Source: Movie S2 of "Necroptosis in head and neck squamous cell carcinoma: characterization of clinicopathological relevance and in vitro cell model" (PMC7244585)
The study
The authors treat human head and neck squamous cell carcinoma lines with combinations of TNF-α (T, a cytokine), a Smac mimetic (S, AT-406, which inhibits cIAP proteins) and zVAD-fmk (Z, a pan-caspase inhibitor), and examine how the cells respond.

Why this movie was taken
It follows the shape of living cells continuously under the triple treatment, TSZ; a companion movie, S1, shows cells given TS without zVAD-fmk. The line is not stated for the movie; it is probably SCC25 or FaDu, the two lines studied in detail. The usual protocol is Smac mimetic and zVAD-fmk for 1–4 h, then TNF-α; how the movie's time zero relates to drug addition is not stated. One panel of greyscale transmitted-light images, with no fluorescent marker described. The printed clock runs from 0 to 19 h; about 77 distinct frames suggest one every 15 min (inferred). Scale bar 200 µm; field 0.50 × 0.37 mm.

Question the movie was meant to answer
How, if at all, do the shape, size, contacts and nuclei of the cells change over time under TSZ?

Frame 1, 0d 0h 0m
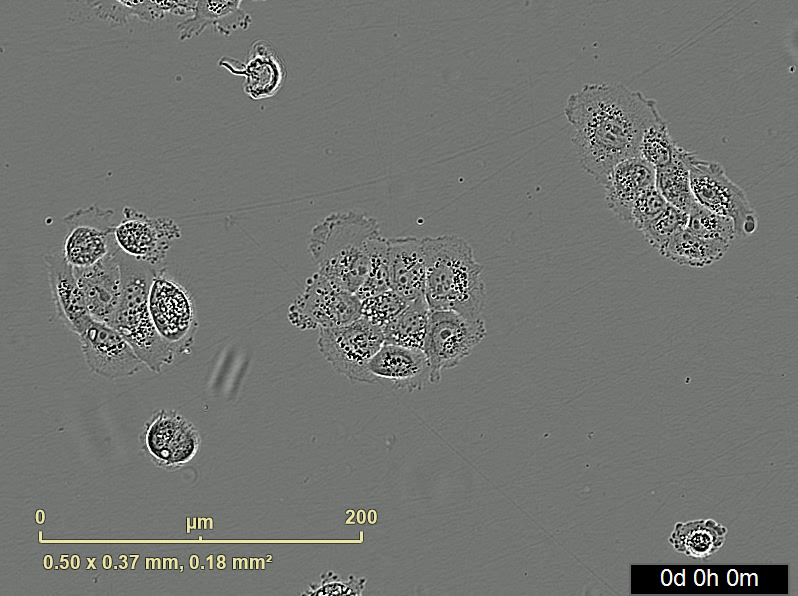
These are human squamous carcinoma cells, which keep the epithelial habit of growing as adherent islands, joined at their borders and spread on the dish by thin lamellae. In TNF signalling as known from other work, TNF-α engages TNFR1, and cIAPs ubiquitinate RIPK1, favouring NF-κB survival signalling. A Smac mimetic removes cIAPs, so RIPK1 can join FADD and caspase-8 and drive apoptosis. With zVAD-fmk blocking caspases, RIPK1 can instead engage RIPK3 and MLKL, which permeabilises the plasma membrane: necroptosis. The movie tests whether these cells swell and rupture, shrink and fragment, or survive; the outcome depends partly on whether the line expresses enough RIPK3.

At clock zero most cells look intact. The central and upper-right islands hold about ten cells each, with continuous shared borders, broad flat margins and dark granules, probably vesicles or lipid droplets, around the nuclei that can be made out. The left island is looser: several cells have retracted into thick, bright-edged domes beside flat neighbours, which could reflect weak attachment, preparation for mitosis or early injury. A few isolated cells are rounded, and a crumpled one with a tail is probably already dying or dead. Because drug timing is unknown, these cannot be assigned to TSZ.

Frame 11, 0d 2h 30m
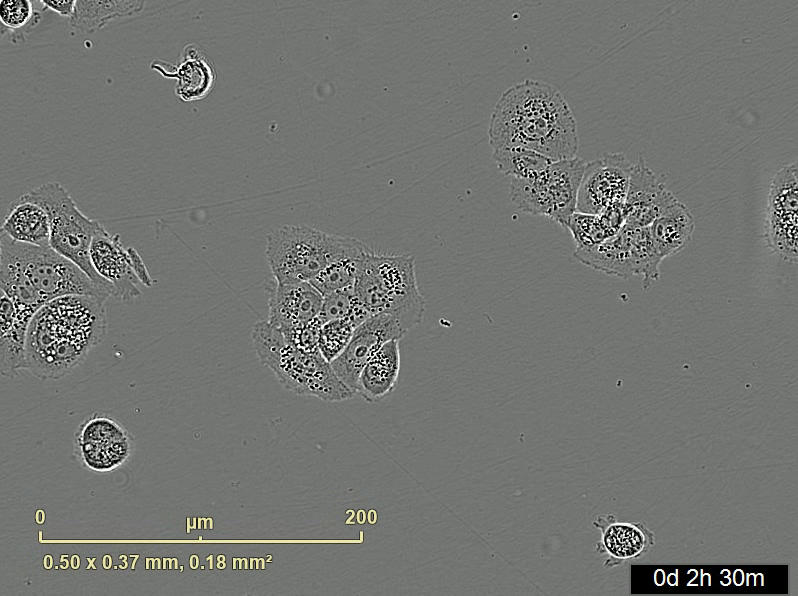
The cells are still alive and motile, with no sign yet of a committed death programme. The domed cells of the left island mostly change shape reversibly. Its largest one spreads over 2.5 h, exposing nuclear outlines and granules, while smaller neighbours round, move along the island edge and flatten again, which weakens the earlier reading of early injury. Such cycling needs working actomyosin and adhesions.

In the upper-right island, one cell becomes a smooth sphere by 30–45 min; two small round cells lie near that site at 1 h 15 min, then the area flattens. This is probably a completed mitosis, though no chromosomes are resolved. Another cell leaves this island and rejoins it, so contacts are being remade. The central island rearranges but stays joined.

No intact cell balloons or bursts, as necroptosis would predict, or fragments. If TSZ is already present, its signalling has not reached membrane failure. The tailed cell stays inert, supporting prior death. The shared leftward shift is field drift, not migration.

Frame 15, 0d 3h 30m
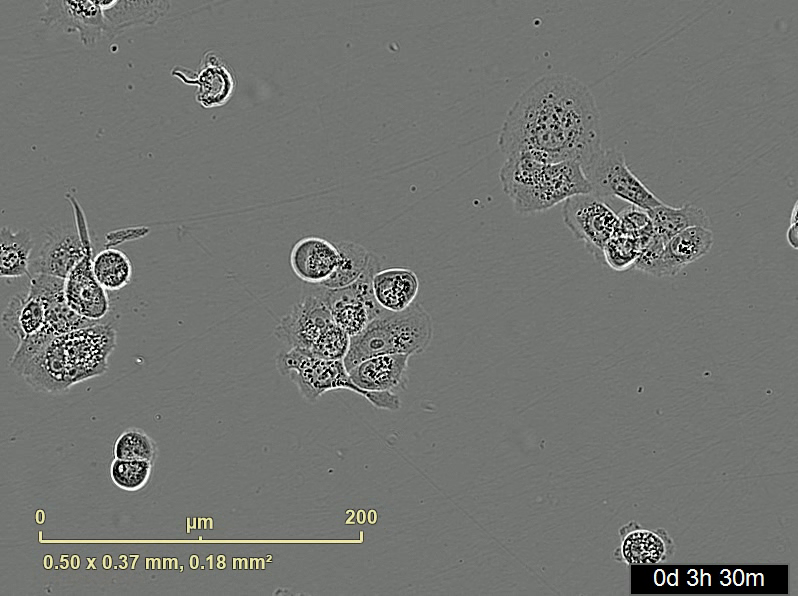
The population now shifts from mild remodelling to contraction: within about 30 min several cells give up their spread shape. In the central island, two outer cells pull in their lamellae between 3 h and 3 h 30 min and become bright-edged near-spheres, while a lower cell is drawn out into a thin tether as borders come apart. A left-island cell also rounds fully by 3 h 15 min, as does one at the far right. This needs strong actomyosin tension, loss of adhesion, or both. Mitotic rounding could explain individual cells, but several so close together suggest an early TSZ response, though drug timing is unknown.

An inner central cell goes first: it is a sharp, bright-edged sphere from 2 h 45 min to 3 h 15 min, then loses that edge by 3 h 30 min without spreading or shrinking. Partial relaxation could do this, but so could a leaking membrane that lets the cytoplasm's refractive contrast fall.

The isolated rounded body, which has shown a notch and internal boundary since the first half hour, parts into two apposed spheres. These are probably two cells losing contact, perhaps older sisters, rather than a division in progress.

One rounding central cell has its granules displaced to one side of smooth cytoplasm, possibly early swelling. No cell has visibly ruptured or fragmented, so apoptosis and necroptosis cannot yet be distinguished.

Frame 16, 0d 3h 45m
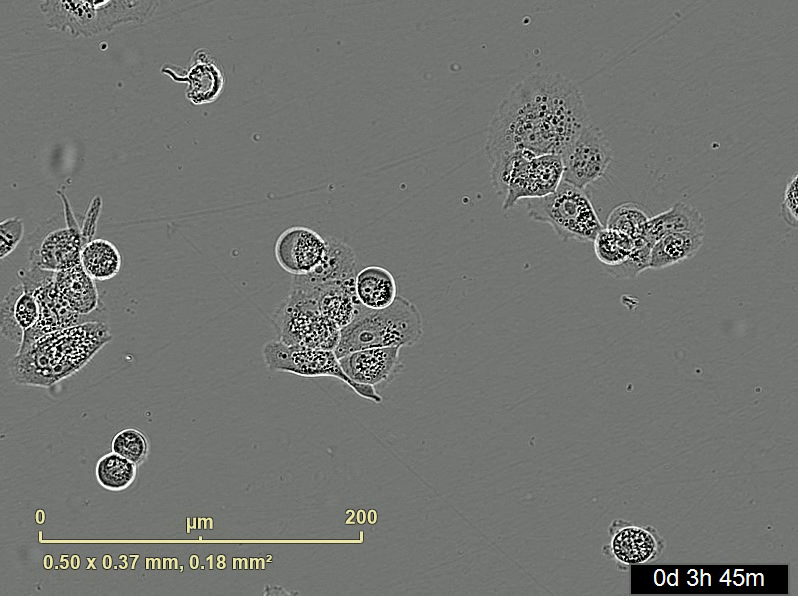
Contraction continues, but it stays patchy and partly reversible. In the central island, the second outer cell completes its rounding, leaving two bright-edged spheres beside neighbours that remain flat and joined. The lower cell pulls in its ragged lamella until its free edge is smooth and taut, and its tether narrows to a tail, as expected when actomyosin tension outpaces adhesion. The upper-right island is also rearranging: one cell under the large spread one develops sharp, concave edges, while the elongated neighbour shortens and spreads against it. In the left island, a domed cell flattens again, so its adhesion machinery still works.

The first rounded outer central cell keeps its granules to one side of clear cytoplasm, but its diameter hardly changes. This weakens the earlier suggestion of swelling there; polarised organelles or a broad cytoplasmic bulge are alternatives. The inner central sphere, by contrast, stays dull and compact without sending out a lamella, which argues against simple relaxation. In the lower part of the upper-right island, a rounded cell now has a smooth pale rim around its granular core, possibly membrane beginning to lift off the cortex.

The paired spheres touch over a narrower area as each rounds up. No open tear or fragmentation is visible, so the death mode, if any, remains open.

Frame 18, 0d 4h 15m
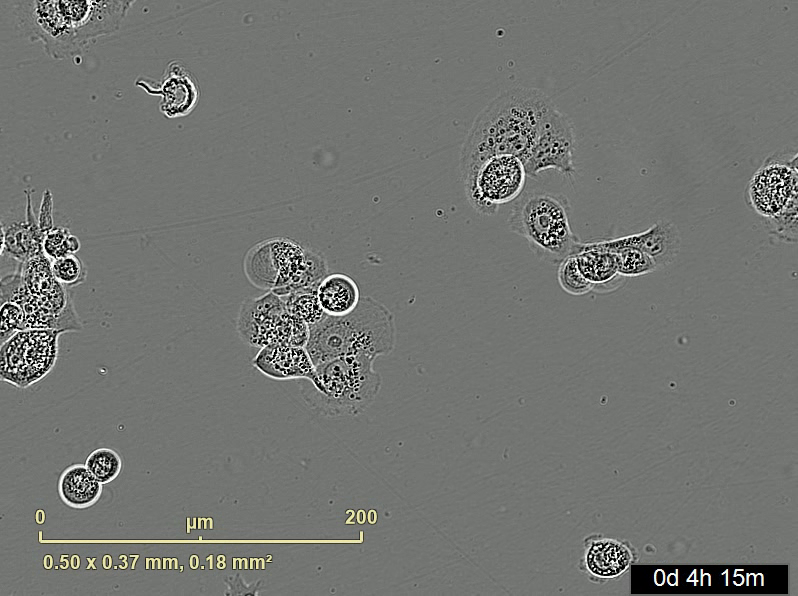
At least one of the rounded cells was preparing to divide. The left-island sphere splits by 4 h into two similar smaller cells, with blebs mainly at their outer ends; by 4 h 15 min the blebs have largely withdrawn. This fits cytokinesis, in which cortical tension is relieved by polar blebs, better than apoptotic fragmentation. I therefore no longer count that cell's rounding as an early TSZ response.

The first rounded outer central cell takes a different course: between 4 h and 4 h 15 min it loses its bright edge and becomes a pale, slightly wider dome, its granules still on one side. It is the clearest candidate so far for swelling with membrane permeabilisation, as in necroptosis. The inner central sphere, dull since 3 h 30 min, and a small upper-right sphere that now also dulls inside a layered pale rim may be on the same path. Flattening could lower contrast too, and no tear is visible.

Contraction elsewhere remains patchy. The concave-edged upper-right cell becomes a near-sphere and a gap opens beside it, while the central tethered cell withdraws its tail as the cell next to it extends a fresh lamella.

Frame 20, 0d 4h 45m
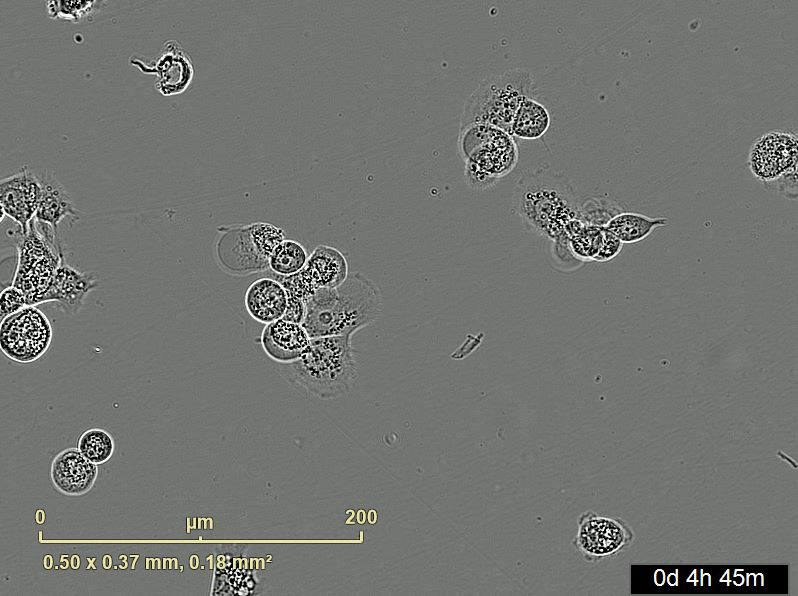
Ballooning now spreads to several cells, making a lytic, necroptosis-like death the leading reading. The first rounded outer central cell's clear side has become a broad, pale, still-bounded balloon, which argues against mere flattening or polarised organelles. The second rounded central cell enlarges and loses its bright edge by 4 h 30 min. The large upper-right sphere does so by 4 h 45 min, as a smooth bulge pushes its granules aside. Pale, rimmed outlines also swell from the small cluster below it, and part of a clear balloon shows at the left island's outer margin. Probably, MLKL-damaged membranes admit ions and water, and blebs lift away from the cortex; without a permeability dye or RIPK3/MLKL readout this remains inference.

In most cells contraction comes first: a left-hand central cell, the largest left-island dome and a cell beside the upper-right spread one become near-spheres, and an elongated cell retracts to a spindle with a tail. The lower of the paired spheres also widens slightly and loses edge contrast.

The left-island daughters spread ragged lamellae by 4 h 30 min, confirming division and showing that the response is asynchronous.

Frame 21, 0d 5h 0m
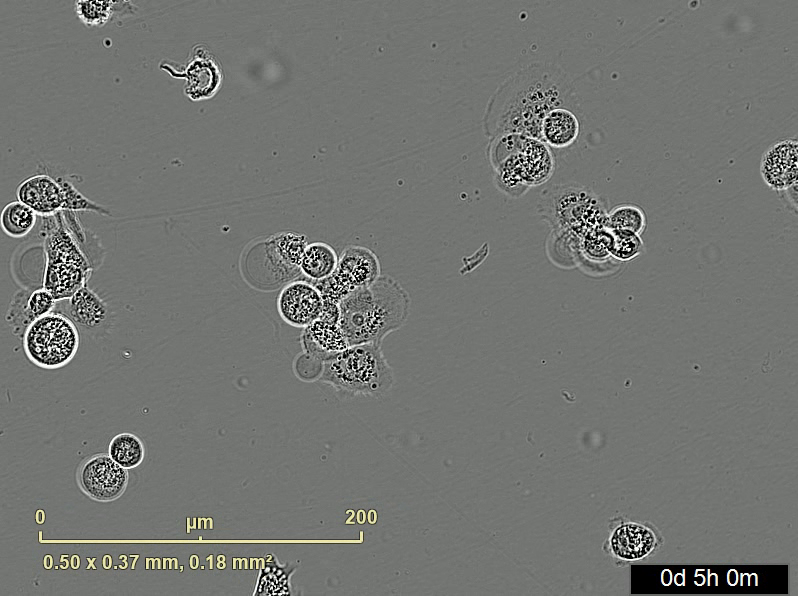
Ballooning is spreading as more cells complete contraction, which strengthens the lytic, necroptosis-like reading. The lower left-hand central cell, a bright-edged sphere with a clear crescent at 4 h 45 min, now has a duller edge, and a smooth, nearly granule-free bleb bulges beside it. This suggests that membrane has detached from the cortex and filled with fluid, while organelles stay in the cell body. A large clear balloon, at least 30 µm across, is now in view on the left island's outer side, and the small upper-right cluster carries two more. The lower paired sphere gains a pale outer shell, so its swelling now looks more convincing; its neighbour stays compact. Slight defocus could exaggerate such rims, but not produce the new bleb.

Contraction remains the commoner change. In the left island, one upper cell becomes a bright oval, and the two recent daughters lose their lamellae again, one narrowing to a point and the lower leaving fine fibres. In the upper-right groups, the tailed spindle rounds up and a nearby spread cell shrinks. The largest left-island sphere keeps its bright edge, so rounding does not immediately lead to lysis.

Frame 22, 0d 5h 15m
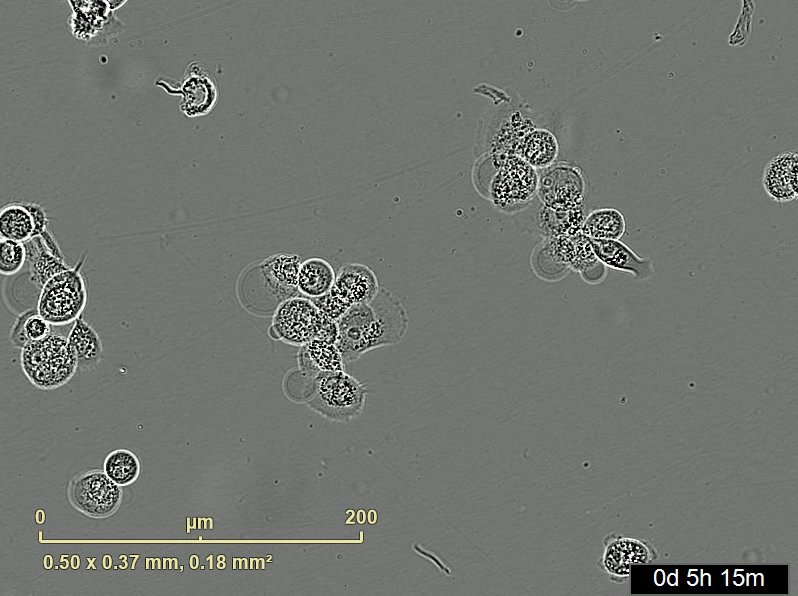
Cells that rounded earlier are now moving into the swollen, low-contrast state, which makes contraction followed by lysis look like the usual sequence. The largest left-island sphere, still bright-edged at 5 h, widens slightly and loses that edge, roughly half an hour after rounding. A left-hand central sphere does the same and pushes out a small clear bleb, as does the bleb-bearing cell below it, whose bleb enlarges. The small sphere in the upper-right island also begins to dull. Neighbouring spheres keep sharp bright edges, so this is not simply defocus. Probably, water enters through MLKL-damaged membranes, lowering the refractive contrast between cytoplasm and medium.

Other cells are still contracting: the angular left-island cell becomes a bright-edged ovoid with a retraction spike, and the granular body of the large upper-right cell draws together, leaving its broad lamella as a faint sheet. By contrast, a rounded cell at that group's edge appears elongated with a tail, so it may still be able to re-spread. The first central balloon remains bounded, and no cell breaks into apoptotic fragments.

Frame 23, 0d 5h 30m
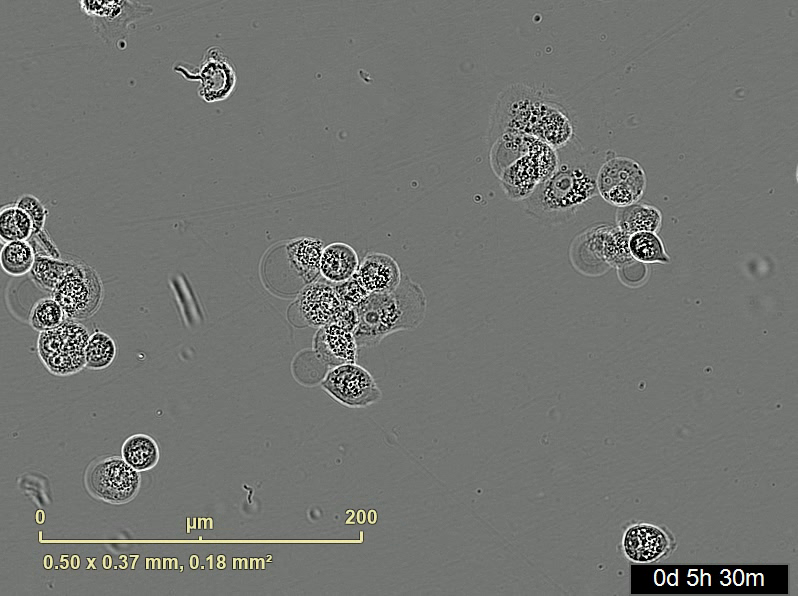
Rounding and lysis are now closely spaced in some cells. The left-island ovoid, bright-edged at 5 h 15 min, has already lost that edge and its retraction spike. A broad pale shell surrounds its granular core, so the step from contraction to swelling took at most 15 min here, faster than the half hour seen before. Probably, MLKL-type damage lets in ions and water, lifting membrane off the cortex while organelles stay behind. In the centre, the bleb of the left-hand cell enlarges, yet the first balloon remains bounded.

In the upper-right groups contacts are lost and a gap opens. There a swollen cell nearly 30 µm wide is now fully exposed, round and pale, its sparse granules massed at one pole with ring-like inclusions in clear cytoplasm. Beside it another cell stays flat with a distinct nucleus, so the response remains asynchronous.

Contraction also recruits new cells: the smaller left-island neighbour becomes a bright sphere, and the lowest central cell draws its margin in to taut points. The tailed cell at the upper-right edge shortens to a bright-edged pear, which weakens my suggestion that it might re-spread. No cell fragments.

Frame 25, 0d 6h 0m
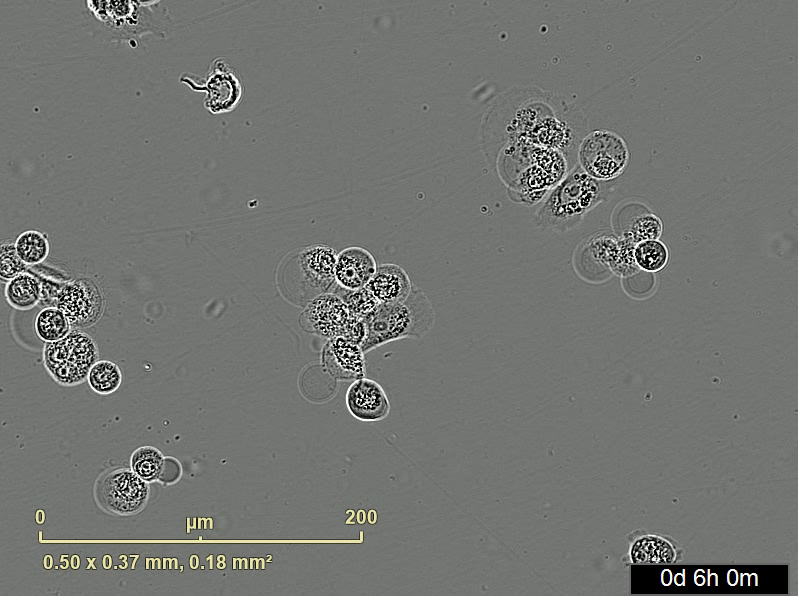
Lysis is now reaching a cell that had held out. The upper of the paired spheres, still compact and bright-edged at 5 h 45 min, loses edge contrast over its body by 6 h and extrudes a smooth, granule-free bleb. It follows its partner by over an hour, so two touching cells need not fail together, although in other epithelial cells membrane damage at junctions hastens the death of abutting neighbours (PMC7305196). In the small upper-right cluster, a second cell inflates a clear balloon by 5 h 45 min. Probably, MLKL-type membrane damage admits water faster than the cortex can contain it.

Other rounded cells are waiting. Four small left-island spheres keep sharp bright edges through 6 h beside two larger cells that have already swollen, so rounding itself does not set the moment of membrane failure.

Contraction still feeds this pool. The pear-shaped cell becomes a sphere, so its tail was a retraction remnant; an upper left-island cell rounds, and the lowest central cell becomes a bright-edged ovoid. The flat upper-right cell with the distinct nucleus narrows, while its spread neighbour gains a rounded pale outline within its lamella, possibly ballooning before full detachment.

Older balloons remain bounded, so permeabilisation, if present, has not dispersed these cells, and none fragments.

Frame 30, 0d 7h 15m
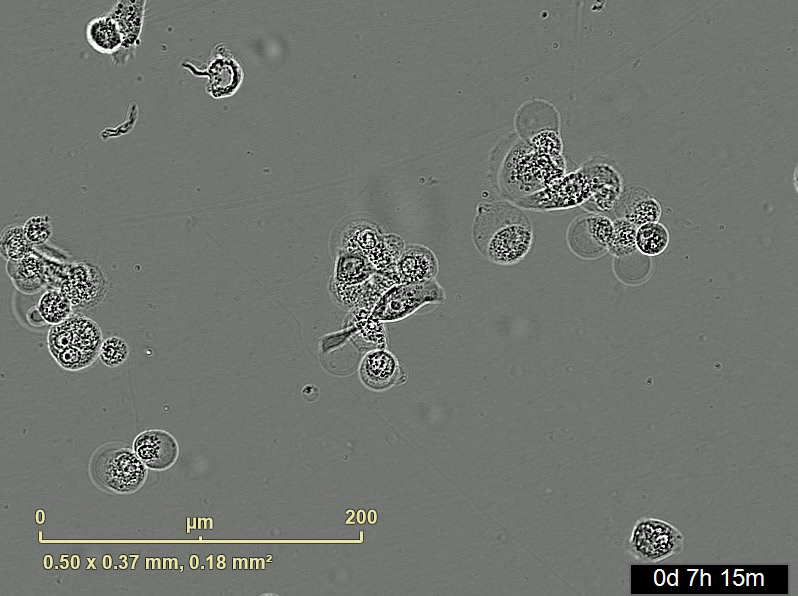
Most cells have now entered the swollen state, while a few still pull, crawl and spread, so TSZ sensitivity is staggered rather than uniform. The lowest central cell is a sharp-edged sphere from 6 h 15 min to 6 h 45 min, then abruptly dulls by 7 h and gains a pale shell and small blebs. The long wait and quick switch suggest threshold-like membrane failure; in other epithelial cells MLKL must build up at the membrane past such a threshold (PMC7305196). In the upper paired cell, the narrow bleb is replaced by 6 h 30 min by a broad clear crescent, presumably as more membrane lifts off the cortex. The upper-right spread cells inflate a clear balloon.

The four small left-island spheres also give way, three between 6 h 15 min and 6 h 30 min and the last by 7 h 15 min, when it puts out a small bleb. Two of them dull without obvious ballooning, perhaps leaking early; apoptosis-like shrinkage is not excluded there.

The flat upper-right cell briefly extends a ragged lamella, then contracts from 6 h 45 min, and the central spread cell narrows to a spindle. At the central island's lower side a thin, granule-free sheet appears by 7 h and draws into a stalked strip, probably cytoplasm pulled out from a cell within the island. A cell at the top edge crawls into view beside a sphere. The swollen cell isolated near the upper-right group at 7 h 15 min, already divided into granular core and clear bulge, may have detached or settled from the medium.

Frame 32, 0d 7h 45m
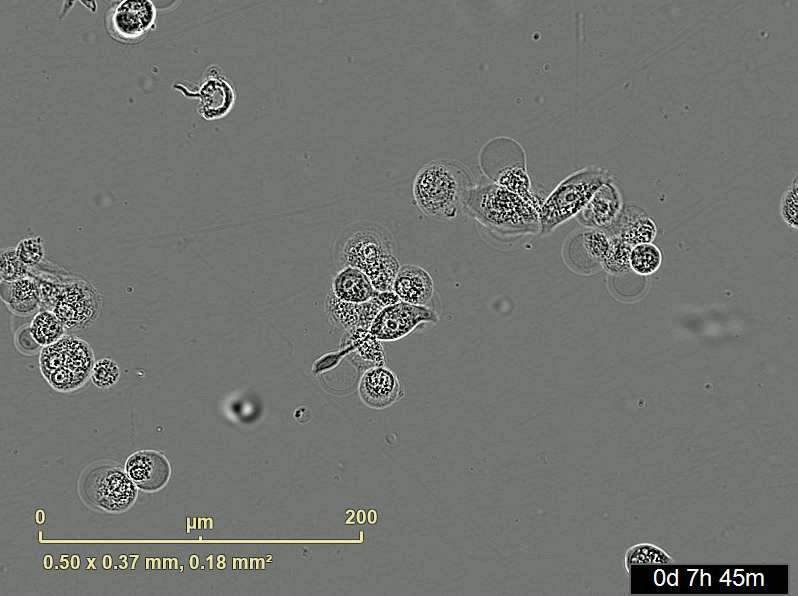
The few cells that still control their cytoskeleton stand out against the swollen majority. The upper-right survivor, which I had as contracting from 6 h 45 min, pushes out a ragged lamella by 7 h 30 min and is an elongated, polarised cell by 7 h 45 min, its nucleus and nucleolus distinct. Its contraction was therefore reversible, and it probably retains an intact membrane, ATP and adhesions. The granular neighbour still touching it changes shape and its clear balloon shifts position, perhaps through traction from this living cell.

By contrast, the isolated swollen cell turns around, its granular core changing sides, and ends beside that group, about 50 µm away after allowing for drift. Its movement looks passive, supporting detachment.

In the centre, the nucleated spindle stays polarised, and an upper-left cell with a clear nucleus, which had come into view among the ghosts by 7 h, rounds. The granule-free strip at the lower side narrows further on its stalk; with no nucleus visible, it is more likely a cytoplasmic fragment than a whole cell. Older balloons keep their outlines, including the small cluster's granule-free one, so swelling still ends in persistent ghosts without fragmentation.

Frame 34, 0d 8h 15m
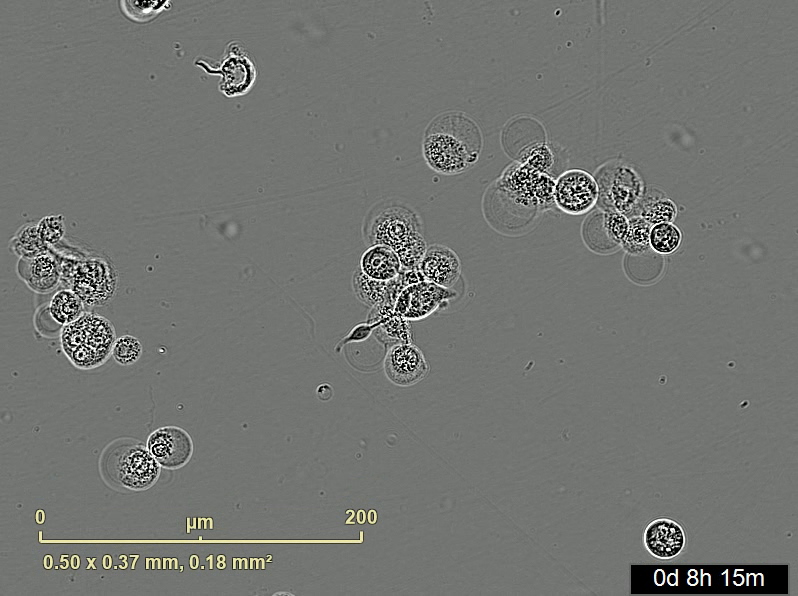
The last motile cells are now losing their hold on the dish, so the upper-right survivor's re-spreading was only a temporary reprieve. Polarised at 7 h 45 min, this cell shortens to a lemon shape with its nucleus still distinct by 8 h, then becomes a bright-edged sphere by 8 h 15 min. Its sharp edge suggests that the membrane still holds. Probably, actomyosin contraction precedes lysis here as elsewhere, although mitotic rounding is not excluded.

Its granular neighbour loses its remaining spread sheet, re-exposing a broad clear balloon beside the organelle-rich core. The balloon is no wider than at 7 h 30 min, so this is shape change around an old balloon rather than new inflation. The detached swollen cell turns again, its granular core and clear bulge coming back into side view as it drifts a little away from the group.

In the centre, the spindle's nucleus becomes harder to discern and a pale outline widens around its tail. If that bulge belongs to the spindle, membrane failure can begin before full rounding. The upper-left central cell completes its rounding with its nucleus visible. Older balloons persist, and no cell fragments.

